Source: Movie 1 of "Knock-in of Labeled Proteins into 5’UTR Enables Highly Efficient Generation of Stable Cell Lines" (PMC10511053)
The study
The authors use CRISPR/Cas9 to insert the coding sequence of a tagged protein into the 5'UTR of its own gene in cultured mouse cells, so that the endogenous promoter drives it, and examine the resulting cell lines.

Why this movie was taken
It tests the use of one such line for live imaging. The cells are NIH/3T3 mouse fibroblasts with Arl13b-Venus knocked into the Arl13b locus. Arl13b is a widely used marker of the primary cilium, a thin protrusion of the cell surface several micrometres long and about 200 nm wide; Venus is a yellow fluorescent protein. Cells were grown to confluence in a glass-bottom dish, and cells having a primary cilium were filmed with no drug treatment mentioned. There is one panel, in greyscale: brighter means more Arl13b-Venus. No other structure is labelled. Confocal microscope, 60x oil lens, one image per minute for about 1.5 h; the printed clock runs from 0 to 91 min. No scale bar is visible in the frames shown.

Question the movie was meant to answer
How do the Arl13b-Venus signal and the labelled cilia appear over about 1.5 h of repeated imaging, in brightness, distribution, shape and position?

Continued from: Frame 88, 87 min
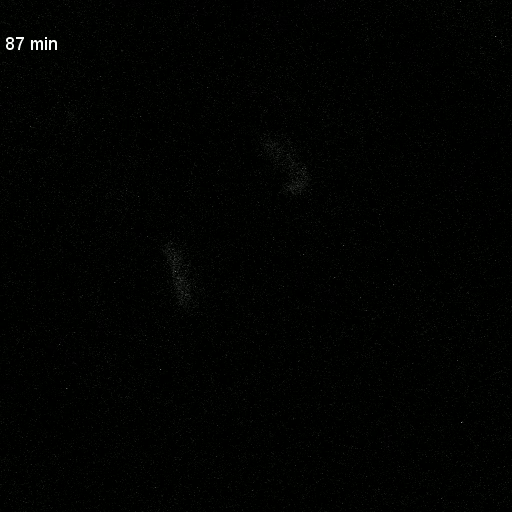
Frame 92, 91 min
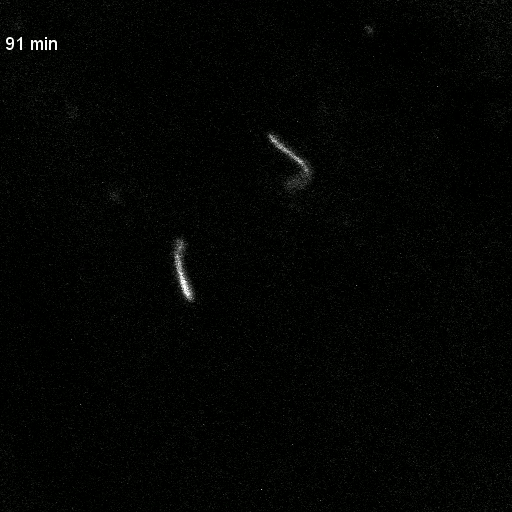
Both fibroblasts end the movie with near-full-length cilia still rich in Arl13b-Venus, so neither resorption nor bleaching has removed most of the label over 91 min. The cilia narrow and brighten together, slowly at 88 min and then steeply to 90 min, as the focal plane returns.

The hooked cilium shows its turned-back end clearly at 88 to 89 min, which confirms that the hook persists. That end then blurs as the shaft sharpens. The neighbour's upper end likewise narrows before its lower end, then blurs by 91 min. This order again places the two flexing ends on the same side in depth, probably as free tips.

Between 90 and 91 min the neighbour's upper part swings across and its bow reverses, while its lower end barely moves and stays sharp. Focus alone cannot reverse a curve, so the axoneme has bent, probably passively under fluid or cellular forces. The lower end remains the likelier base, though no basal body marker confirms it.

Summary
Each confluent fibroblast normally builds one primary cilium: a microtubule axoneme templated by a basal body, inside membrane that concentrates Arl13b. Arl13b supports ciliary protein traffic and Hedgehog signalling. Here two cilia, probably on neighbouring cells, stay strongly loaded with Arl13b-Venus from 0 to 91 min, while the cell bodies remain almost dark.

Focus swings every 17 to 21 min, which suggests instrument drift, perhaps thermal, more than cell behaviour. Near 8–13, 24–31, 44–47 and 85–87 min the cells' faint haze vanishes with the ciliary signal, so the plane lies away from the cells. Near 54–59 and 73–78 min the haze stays strong, so it lies toward them. The cilia are sharp near 2, 19, 51–52, 61–70, 80 and 90 min; the recovery near 37 min is only partial. The order in which ends blur after 51 min makes the hooked cilium's lower end and its neighbour's upper end the probable free tips.

The axonemes bend. One cilium hooks at its lower end at 19–21 min, shows little bend near 36 min, and is bent there again at 50 min and from 65 min. Its neighbour, kinked at 0 min, swings mostly between 14 and 18 min, bends repeatedly to one side at 61–70 min, and bends to the other at 79–80 and 91 min. Passive forces on flexible axonemes probably drive this; neither cilium resorbs or is shed.

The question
The movie answers this partly. The label survives: best-focus signal near 52 min is at least as high as at the start, and near 80 min it is only about 15–20% lower, which bleaching or tilt could explain. Arl13b-Venus still fills both cilia at 91 min without lasting gaps. Shape and orientation change substantially (compare 0, 20, 70 and 80 min), while both cilia remain in the same neighbourhood. The neighbour's lower end wanders by more than half its length over the movie. From 80 to 91 min the hooked cilium's upper end moves sideways by about a quarter of its length, while fixed bright specks hardly move, so this is not stage drift.

Bleaching rate and true length cannot be measured, because focus and tilt vary without depth information. Blurred frames such as 45 min say little about protein amount, and one image per minute cannot show how fast the cilia move. Two cilia, without untagged controls, cannot show that the tag is harmless.

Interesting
1. One cilium repeatedly bends at the same end. This could reflect lasting curvature, local axoneme weakness or contact with a neighbouring cell. The recurrence is clear, the cause uncertain; kinked deflection of primary cilia is also reported under flow (PMC3555858). Fast z-stacks with axoneme and cell-membrane markers would test it.

2. The neighbour's upper part bends again about every 3 min from 61 to 70 min, then reverses sides, while the other cilium keeps its orientation. Local fluid forces or actin acting on the basal body are possible; primary cilia are modelled as passive beams on an actively moving basal body (PMC7105448). I am confident it moves, but the apparent interval may come from slow sampling. Its lower end is probably the base after 51 min, although at 4–7 min the focus order was opposite, so its tilt differed then. A centriole marker and faster imaging, with controlled flow or actin inhibition, would separate these.

3. The hooked cilium's traced path, hook included, is about a fifth longer at 51 min than at 0–20 min, and changes little afterwards. It may have grown while out of focus, or brought a hidden tilted segment into the plane. My confidence in growth is low to moderate. Three-dimensional length tracking with an axoneme marker, with and without blocking intraflagellar transport, would decide.

